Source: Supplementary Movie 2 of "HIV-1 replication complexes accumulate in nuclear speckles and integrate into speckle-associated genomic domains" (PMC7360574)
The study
The authors image fluorescently labelled HIV-1 in living and fixed human cells to follow the early steps of infection, around and inside the nucleus.

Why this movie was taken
It is part of the basic live-cell description of infection in primary human monocyte-derived macrophages. The virus is a VSV-G pseudotyped, eGFP-reporter HIV-1. Green is integrase-mNeonGreen (INmNG), marking viral replication complexes; red is CypA-DsRed, a marker of the viral capsid protein; blue is SNAP-Lamin, marking the nuclear envelope. Single panel, confocal. A clock is printed, from 1 min to 10 h 38 min; how its zero relates to infection is not stated. For fast imaging the methods give one Z-stack every 40-90 s; the exact interval here is not stated. The printed "2x" and "5x" are not explained (possibly playback speed). White arrowheads point to particles of interest, and track lines may be overlaid. There is a scale bar, but its length is not stated. Whether these cells were pretreated with Vpx (to deplete SAMHD1) is unsure.

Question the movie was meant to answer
How do the position, movement and green and red signals of individual viral particles at or in the nucleus behave over time?

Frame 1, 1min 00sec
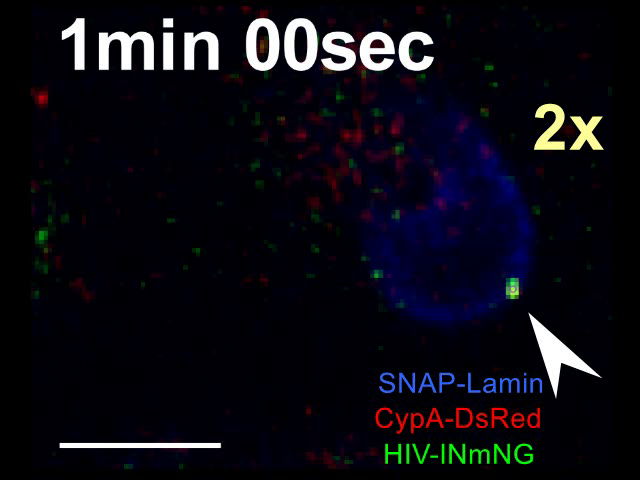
A macrophage that no longer divides keeps its nuclear envelope closed, so HIV-1 must carry its genome in through nuclear pores. VSV-G delivers viral cores by endocytosis and fusion. Each core is a capsid shell enclosing the RNA genome, reverse transcriptase and integrase, and it reverse-transcribes the RNA into DNA bound for host chromatin. INmNG follows the replication complex. CypA-DsRed binds the capsid lattice tightly, so its loss from an INmNG spot would suggest that capsid has been shed, or that CypA has been displaced or bleached. The experiment asks where and when a complex docks, enters and moves, and whether it keeps its capsid marker.

At this moment one arrowed complex sits at the nuclear rim, overlapping the SNAP-Lamin edge. It carries strong INmNG with some CypA-DsRed signal, so it probably still holds capsid protein. It may be docked at a pore, but a single image cannot separate docking from a position just inside or outside the lamina. Many weaker puncta crowd the cytoplasm on the opposite side of the nucleus, most carrying mainly one marker. Some are probably virions or their debris in endosomes, including CypA-DsRed released from cores. Because clock zero is undefined, the infection's age is unknown.

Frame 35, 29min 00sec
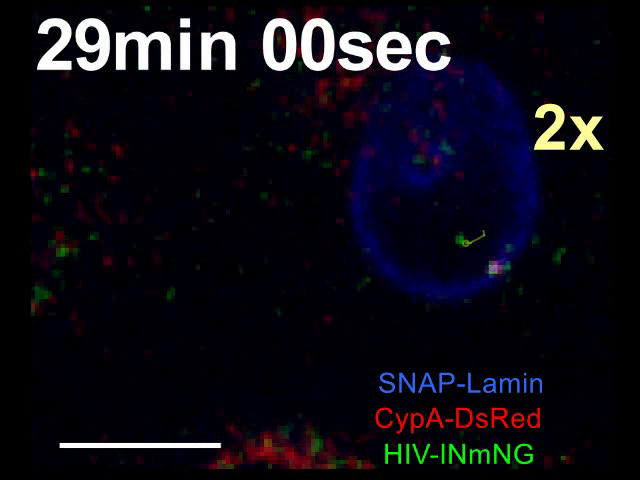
The rim complex stays on the lamina for nearly half an hour, keeping its place as the nucleus changes shape. This persistence suggests tethering, probably at a pore through capsid-nucleoporin contacts, rather than a chance pass. Its CypA-DsRed signal fluctuates: clear at 10 and 15 minutes, weak at 20 and 24, then evident again at 29 as INmNG dims. With no sustained loss of CypA-DsRed, the complex shows no clear uncoating; focus and noise could explain the swings.

A second, dimmer INmNG spot appears inside the lamin boundary at 10 minutes, without obvious CypA-DsRed. It is not distinguishable at 15 or 20 minutes, then a track marks that region and a spot lies slightly deeper by 29. They are probably the same replication complex drifting in and out of focus. Already inside, it may have lost most of its CypA-DsRed during entry, as described in other live-imaging work, but its crossing was not seen. It need not have come from the rim complex, which remains in place.

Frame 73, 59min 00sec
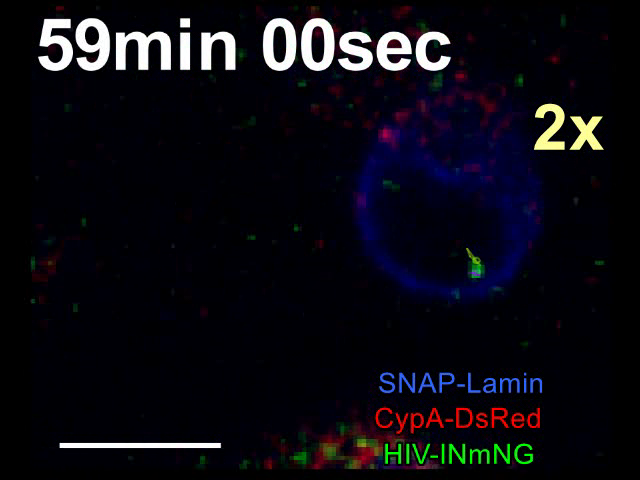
The rim complex loses its CypA-DsRed while still docked, and only then enters the nucleus. The marker is clear at the lamina at 31 and 32 minutes, has fallen to background by 33 and stays there through 59 minutes. INmNG dips at 33 to 34 minutes but is bright again at 36, still against the lamina, so bleaching or defocus of the whole particle cannot explain the lasting loss. By 37 to 38 minutes the spot lies clearly inside, about a tenth of a nuclear width from the SNAP-Lamin edge. The order, marker loss and then entry within about five minutes, fits uncoating at the pore, which other work finds before import of complexes that go on to integrate [PMC7693591]. Pore factors could also have displaced CypA. Much capsid protein may remain, since nuclear complexes in macrophages stain strongly for it [PMC6400501].

After this quick step the complex only wanders just beneath the envelope, probably confined by chromatin. The earlier nuclear complex, mostly followed by its track because its INmNG is hard to see, draws close by 59 minutes. They may be heading for a shared compartment, as other work describes at nuclear speckles, but proximity could be chance or overlap in depth. A third INmNG spot lies inside the opposite lamina from 34 minutes, its entry unseen.

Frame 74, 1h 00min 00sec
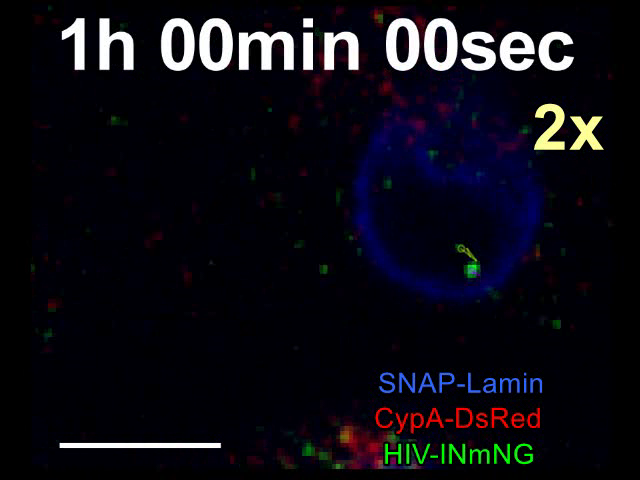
The two nuclear complexes have not joined. Within one minute the dimmer, earlier complex moves back from its neighbour by about a tenth of the nuclear width, toward the nuclear interior, with faint INmNG beside its track marker. The brighter complex, the one that came from the rim, barely shifts and stays just beneath the lamina. This reversal weakens my earlier suggestion that they were heading for a shared compartment; a brief encounter, or overlap in depth, now fits better.

Back-and-forth motion of this kind suggests random movement through gaps in chromatin rather than directed transport. The brighter complex may be held more tightly by peripheral chromatin, though localisation error on so dim a spot could exaggerate the difference in mobility.

The brighter complex keeps strong INmNG without evident CypA-DsRed, so its post-entry state is unchanged. The third INmNG spot also remains inside the opposite lamina, having moved little.

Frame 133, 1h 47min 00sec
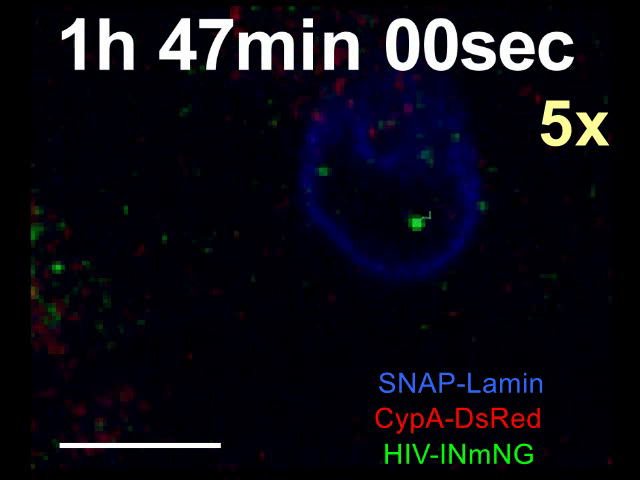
The two nuclear complexes now come together, so I was wrong to read their brief separation as evidence against a shared destination. Their tracks close in by 1h 08min, meet at about 1h 16min, where the authors mark a merge, and then both follow one INmNG spot through 1h 32min. That spot also moves from just beneath the lamina to roughly twice that depth, and it stays single at 1h 47min. Sixteen minutes or more together argues against a chance pass. The complexes probably share a nuclear compartment, perhaps a speckle as in other work, but no speckle marker is present and they may lie side by side below the resolution limit.

The merged spot lacks evident CypA-DsRed, while a particle with strong INmNG and CypA-DsRed appears outside the nucleus at 1h 16min and 1h 23min. DsRed is therefore still detectable, which makes general bleaching an unlikely explanation for its absence inside. The third complex, intermittently visible, remains apart near the opposite lamina.

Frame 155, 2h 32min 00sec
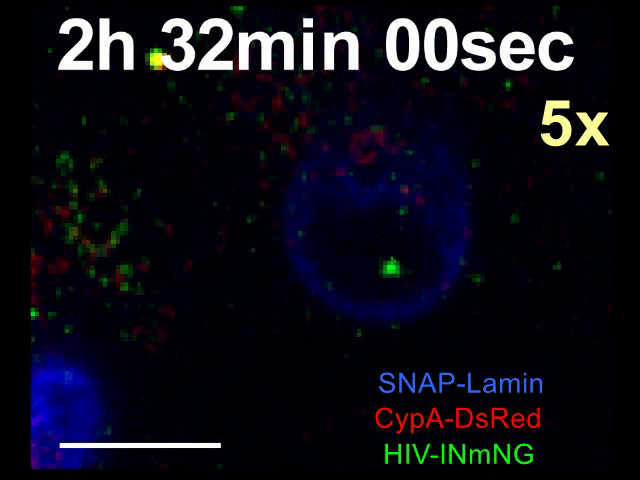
The merged complexes now settle in one nuclear site: a single INmNG spot persists for 45 minutes, keeping roughly its depth beneath the lamina as the nucleus shifts and changes shape. It makes only short local excursions, dims near 2h 06min and recovers, and never visibly splits, now more than an hour after merging. This strengthens the case for retention in a shared compartment or on the same chromatin, though two complexes below the resolution limit would look identical.

The spot still lacks evident CypA-DsRed, while a particle strong in both markers appears far outside the nucleus by 2h 18min and persists. That again argues against general bleaching, but not against some capsid remaining without CypA.

The third complex also stays put. Its weak INmNG spot drops out of view but returns just inside the opposite lamina at about 2h 04min and again at 2h 26min and 2h 28min, without CypA-DsRed, so it is probably moving in and out of focus. From 2h 24min to 2h 28min a bright particle carrying both markers sits by the nuclear indentation, where macrophages often gather endosomes around the centrosome. It is gone by 2h 32min, so the frames show no further entry.

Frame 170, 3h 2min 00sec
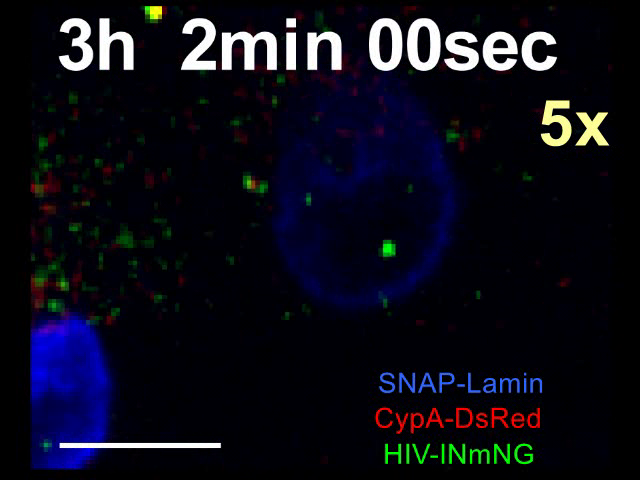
The merged complexes stay confined to one nuclear site, now about 1 h 45 min after they met. Their single INmNG spot makes a short excursion of about a tenth of the nuclear width and dims at 2h 42min. It is bright again by 2h 48min at much the same depth, so the dimming was probably movement out of focus rather than loss of integrase. Short, reversible steps like this fit a complex held in a compartment or on locally jiggling chromatin. It still lacks evident CypA-DsRed.

A weaker INmNG spot without CypA-DsRed recurs just inside the opposite lamina at 2h 38min, at 2h 50min and from 2h 54min to 3h 2min, at nearly the same place each time. It is most likely the third complex returning to focus rather than a new arrival. It has stayed apart from the merged pair, so not every nuclear complex is drawn to their site within this time.

Outside, a particle carrying both markers appears intermittently beside the envelope, and another INmNG spot touches the far rim at 2h 52min and 2h 57min. Viral material still reaches the nuclear surface, but neither particle is seen entering.

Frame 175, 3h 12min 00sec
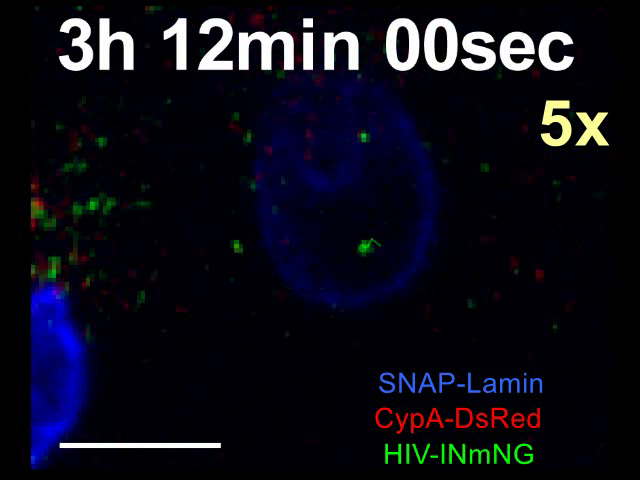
The merged complexes remain lodged in the same part of the nucleus, now nearly two hours after meeting. Their INmNG spot shifts by more than a tenth of a nuclear width, but both nuclei move the same way. Relative to its own lamina the spot moves only slightly, so the track mostly records shared cell or field drift, not transport through chromatin. INmNG dims at 3h 8min and partly recovers by 3h 10min, which suggests focus changes rather than integrase loss. CypA-DsRed is still not evident there.

An INmNG spot again appears just inside the opposite lamina at 3h 10min. At 3h 12min that site is empty and another spot lies near the nuclear indentation. One complex crossing that distance in two minutes would be unusually fast beside the confined pair, so these are probably different particles. The second may lie in cytoplasm over or within the fold. The neighbouring nucleus also overlaps an INmNG spot, possibly another nuclear complex, but no entry is seen in either cell.

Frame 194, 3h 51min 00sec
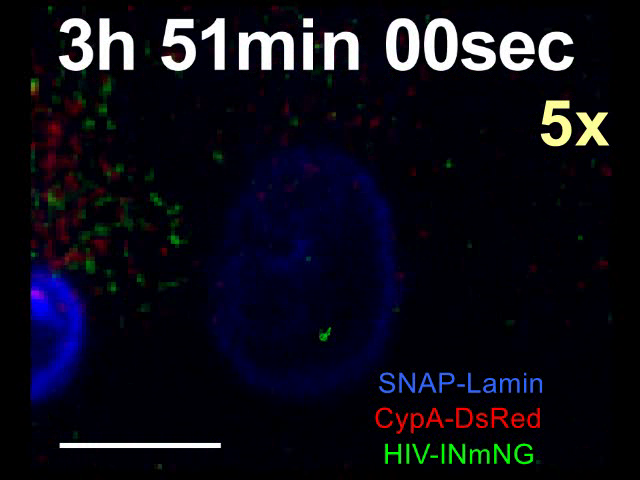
The merged complexes now ride with the nucleus as it moves. Mostly between 3h 24min and 3h 39min, the nucleus shifts by roughly half its width, while the neighbouring nucleus does not follow, so this is probably migration of the cell or repositioning of its nucleus rather than field drift. The INmNG spot keeps nearly the same distance from its own lamina, as expected if the complexes are held by chromatin or a nuclear compartment. It looks elongated at 3h 33min and again, with two lobes, at 3h 43min, becoming compact between and afterwards. Two close complexes turning within one site would do this; movement during the scan could too. CypA-DsRed remains inapparent there, and the INmNG dimming at 3h 51min may be a focus change.

Outside, several particles bright in both markers cluster beside the envelope at 3h 24min and are gone by 3h 33min. They are probably virions or cores carried together in endosomes, passing through rather than docking. An INmNG spot touches that side of the rim at 3h 33min but does not persist, and no entry is seen.

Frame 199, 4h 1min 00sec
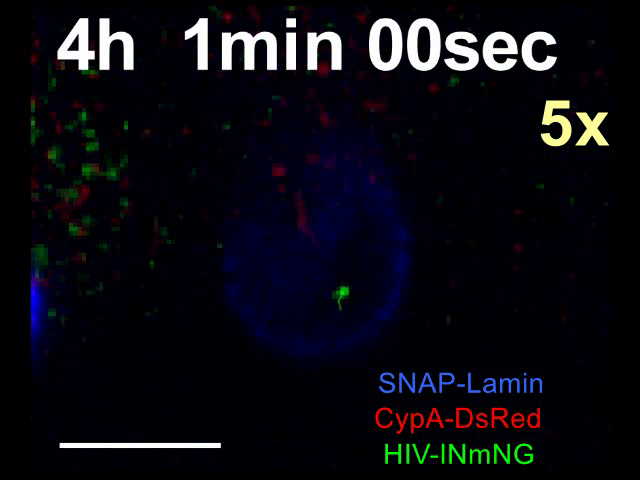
The merged complexes are carried with their nucleus again while holding their place inside it. The nucleus shifts by roughly a quarter of its width, mostly after 3h 57min, and rounds up in this optical view. The INmNG spot moves almost equally, so its distances from the nearest lamina barely change. The neighbouring nucleus retreats the opposite way, which rules out simple field drift and points to movement of the cells or their nuclei. Retention by chromatin or a nuclear compartment still fits best. INmNG is bright again at 3h 53min, dims at 3h 59min and returns at 4h 1min, supporting focus change over integrase loss; CypA-DsRed remains inapparent.

The crowded puncta between the cells recede with the neighbour, so many probably belong to its endosomes. At 4h 1min an elongated CypA-DsRed structure without clear INmNG overlies the fading, indented end of the nucleus. It is probably a moving or tubular endosome in cytoplasm over a fold, not a complex entering.

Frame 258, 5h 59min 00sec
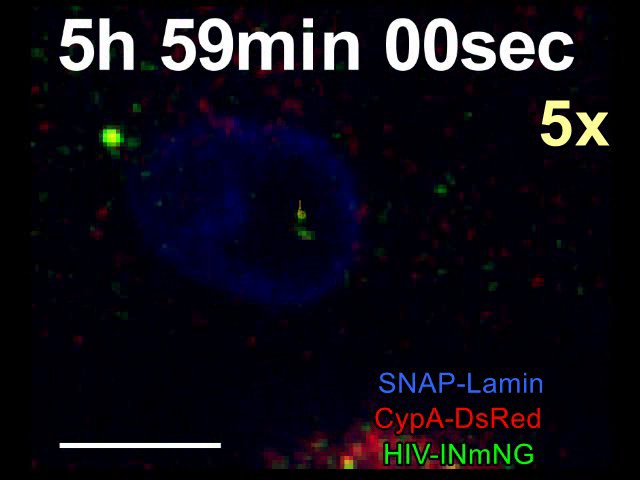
The merged complexes are retained through major nuclear remodelling, now about 4 h 40 min after they met. The nucleus narrows to a pointed end, rounds up at 4h 41min, turns kidney-shaped by 5h 1min and becomes a larger oval by 5h 19min, while INmNG stays a compact spot beneath one side of the lamina. Its slow shift along that side probably reflects the nucleus rotating or reshaping, with the complexes carried by chromatin or a nuclear compartment. CypA-DsRed remains inapparent there.

INmNG is almost absent at 5h 37min but back two minutes later, so it had left focus. It looks two-lobed at 5h 51min and 5h 53min, and at 5h 59min a spot lies just beside the track marker. The complexes may be separating enough to resolve, or another may be close by; defocus still prevents a firm reading.

One or more particles carrying INmNG and variable CypA-DsRed lie at or beside the pointed end of the nucleus from about 4h 21min to 4h 33min. They have left the rim soon afterwards, with a dual-marker particle just outside it at 4h 39min. If it is the same particle, it reached the envelope, kept its marker and did not enter, the opposite of the first complex; other work reports that docked cores keeping CypA-DsRed fail to enter and return to the cytoplasm [PMC7693591]. No diffuse eGFP fills the cell.

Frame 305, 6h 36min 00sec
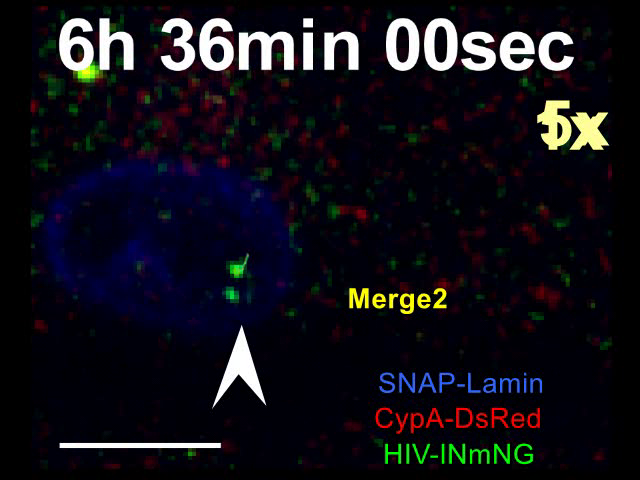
The nuclear site now holds two INmNG spots that can be resolved, so another replication complex has probably come close to the earlier pair. The authors' "Merge2" label, and their arrowhead on the weaker spot from 6h 30min, suggest a newcomer, perhaps the third complex. Its approach from the lamina cannot be followed here, so a split of the pair, as I raised at 5h 59min, is less likely but not excluded.

The spots lie close together at 6h 15min and remain about a tenth of a nuclear width apart through 6h 36min. The weaker one drops from view briefly at about 6h 23min, 6h 31min and 6h 34min, then returns at much the same distance. These gaps are probably changes of focus or overlap in depth rather than repeated contact, and merging is not yet shown. Staying so close without drifting apart suggests that the same chromatin neighbourhood or compartment confines both.

The nucleus, apparently lobed with an internal lamin fold, shifts by about a third of its width, and the complexes travel with it inside the larger lobe. Neither shows clear CypA-DsRed, while a cytoplasmic particle keeps both markers and does not enter. Rising background speckle makes faint signals less certain.

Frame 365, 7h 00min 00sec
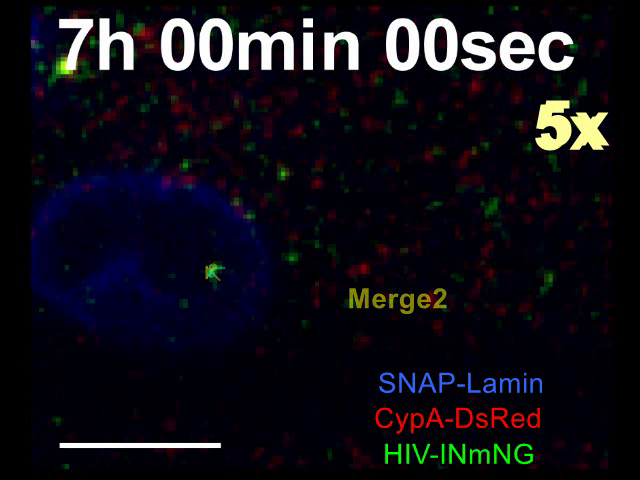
The newcomer and the earlier pair join at about 6h 44min. The weaker INmNG spot, though too faint to see well at 6h 40min, is plainly separate at 6h 43min, about a tenth of a nuclear width away. At 6h 44min the two form one long, two-lobed body, and by 6h 46min a single compact spot. Through 7h 00min they then alternate between compact and elongated, as at 6h 52min, 6h 56min and 6h 59min, without separating clearly again. The complexes probably lie side by side and shift or turn within a small space rather than fusing into one body, though movement during the scan could also stretch the spot. A second convergence on one site makes chance less likely and favours a shared compartment, such as a speckle, or a common chromatin domain that captures arriving complexes. In macrophages, other work finds several complexes merging into stable clusters at speckles [PMC7693591].

The nucleus drifts by about a tenth of its width and carries the cluster along in its larger lobe. INmNG nearly vanishes at about 6h 57min but is back by 6h 59min, so it had left focus; at 7h 00min track lines cover it. CypA-DsRed remains inapparent there, while a particle outside the nucleus still carries both markers.

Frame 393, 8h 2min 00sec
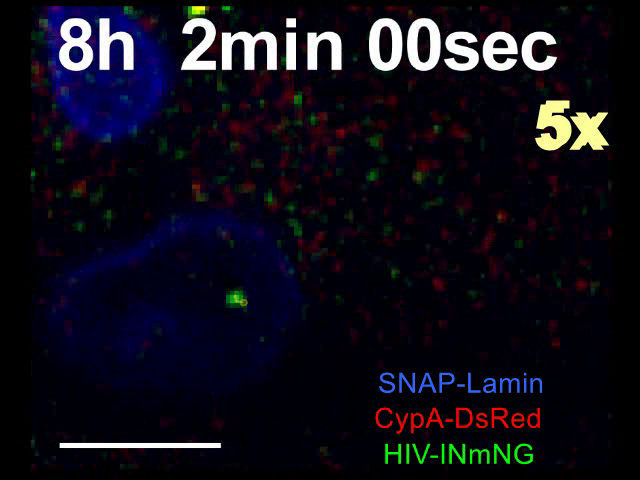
The captured complexes remain one INmNG cluster across another hour, so the second merge now looks durable: no separate companion reappears in the frames shown. The movie skips from 7h 04min to 7h 32min, so a brief separation then cannot be excluded. The cluster still moves within the nucleus. Between 7h 34min and 7h 44min it shifts by about a tenth of a nuclear width toward the lamina facing the neighbouring cell, then drifts back to roughly its former depth by 8h 2min. Such reversible movement fits a compartment or chromatin domain jostled in place, although changing nuclear shape could contribute.

The nucleus itself reshapes: its internal lamin fold fades and the side facing the neighbour flattens, then bows slightly inward. Both nuclei shift the same way, so part of the displacement may be shared drift. INmNG is bright at 7h 2min, dimmer around 7h 44min to 7h 52min and bright again at 8h 2min, which argues against lasting integrase loss. The cluster shows no clear CypA-DsRed, whereas a particle near the neighbouring nucleus still carries both markers. Neither cell shows diffuse eGFP.

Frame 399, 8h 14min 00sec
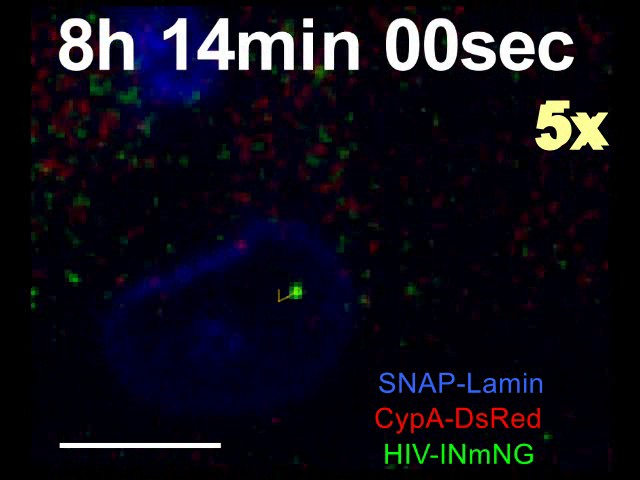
The captured complexes travel with their nucleus again and stay together as one INmNG spot. The nucleus shifts by about a fifth of its width in 12 minutes and carries the spot almost equally, so most of the track records nuclear displacement rather than movement through chromatin. The neighbouring nucleus shifts sideways in the same direction while also receding, so shared drift probably contributes alongside movement of the cells. Relative to its own lamina, the cluster ends only slightly closer to the envelope, consistent with retention in a compartment or on chromatin. The lamina facing the neighbour straightens, showing that the nucleus is still being reshaped.

INmNG looks broader at 8h 12min but is compact and bright at 8h 14min, so this is not a lasting split. CypA-DsRed remains inapparent there. Weak INmNG appears at the rim nearest the cluster from 8h 8min to 8h 12min, then a CypA-DsRed punctum touches the straightened lamina at 8h 14min. Against this speckled background, neither establishes docking, and no entry is seen.

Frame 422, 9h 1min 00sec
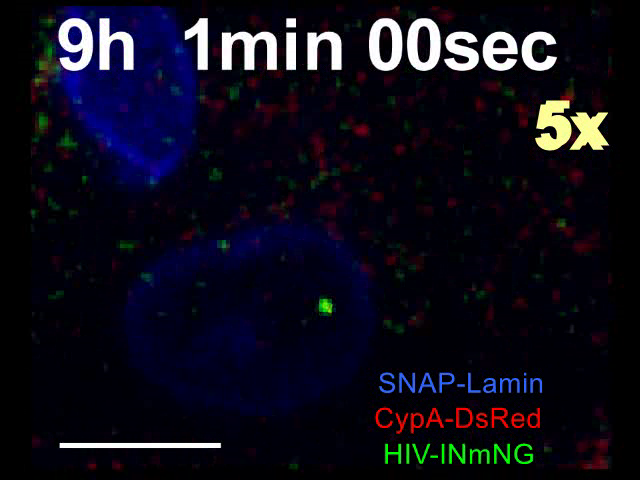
The captured complexes stay in one nuclear site while the nucleus relaxes from a flattened shape into an oval, now about two and a quarter hours after the second merge. The side facing the neighbour bulges outward by 8h 39min and the oval is clear by 8h 53min; a slight dip returns by 9h 1min. Through this remodelling the INmNG cluster keeps roughly its distance from the nearest side lamina, fitting retention in a compartment or on chromatin.

INmNG is stretched one way at 8h 45min and nearly at right angles at 8h 53min, then compact and bright at 9h 1min. Side-by-side complexes turning in a small space could explain this, as could scan motion or track lines. CypA-DsRed is still not evident there, whereas a particle between the cells carries both markers at 8h 45min.

The neighbouring nucleus advances, mostly from 8h 31min to 8h 45min, and its lamin rim sharpens, so it probably also moves into focus. A weak particle with both markers touches the infected nucleus's rim at 8h 27min and INmNG touches it again at 9h 1min, but no entry or diffuse eGFP is seen.

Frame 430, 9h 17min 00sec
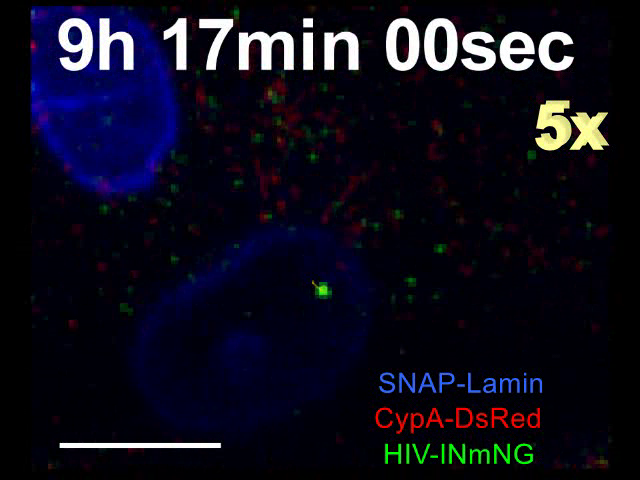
The captured complexes stay together as the nucleus tilts around them. The lobe holding the cluster stays up toward the neighbouring cell while the opposite end swings away, and the facing lamina flattens by 9h 15min. The INmNG spot moves toward that lamina by less than a tenth of a nuclear width, mostly before 9h 7min, then only jitters. Nuclear rotation and reshaping could account for most of this, with the complexes carried by chromatin or a compartment. INmNG remains one spot without evident CypA-DsRed, and the spot that touched the rim at 9h 1min does not persist, so it gives no support for stable docking.

The neighbouring nucleus also reshapes: its pointed tip blunts by 9h 7min, rounds by 9h 15min, and a lamin fold crosses it at 9h 17min. Both nuclei are probably being deformed by their cells' cytoskeletons, although changing focus may contribute. Weak INmNG overlies the neighbour's nucleus at 9h 15min and 9h 17min, but is too close to the background speckle to establish a nuclear complex.

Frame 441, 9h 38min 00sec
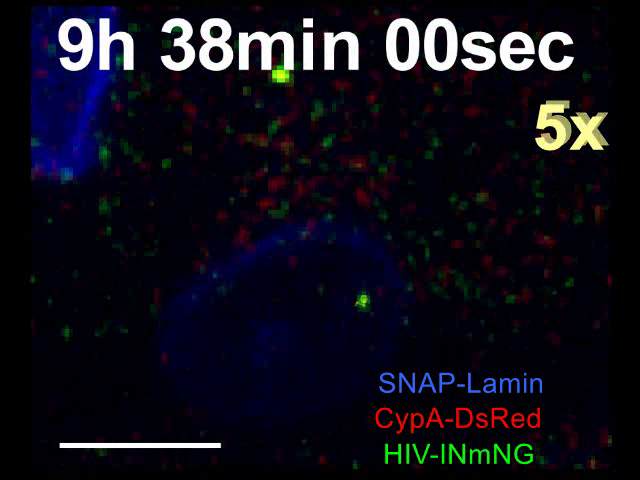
The captured complexes are still carried as one unit by their nucleus, about three hours after the second merge. The nucleus shifts by roughly a tenth of its width, mostly between 9h 30min and 9h 34min, and the INmNG cluster moves with it, ending nearly as far from its closest lamina as before. The neighbouring nucleus moves the same way in that step, so shared drift probably contributes. INmNG is broad at 9h 24min and weaker by 9h 34min, within its earlier fluctuations. A track marker overlies the spot at 9h 38min, so its tint there is no evidence of regained CypA-DsRed.

In the cytoplasm between the cells, a particle strong in both markers appears by 9h 26min and persists without approaching either envelope, probably an endosomal virion or unentered core coming into focus. The neighbouring nucleus retreats overall and its lamin fold disappears by 9h 30min, through unfolding or changing focus. INmNG spots touch its rim from 9h 30min, but shifting positions establish neither docking nor entry.

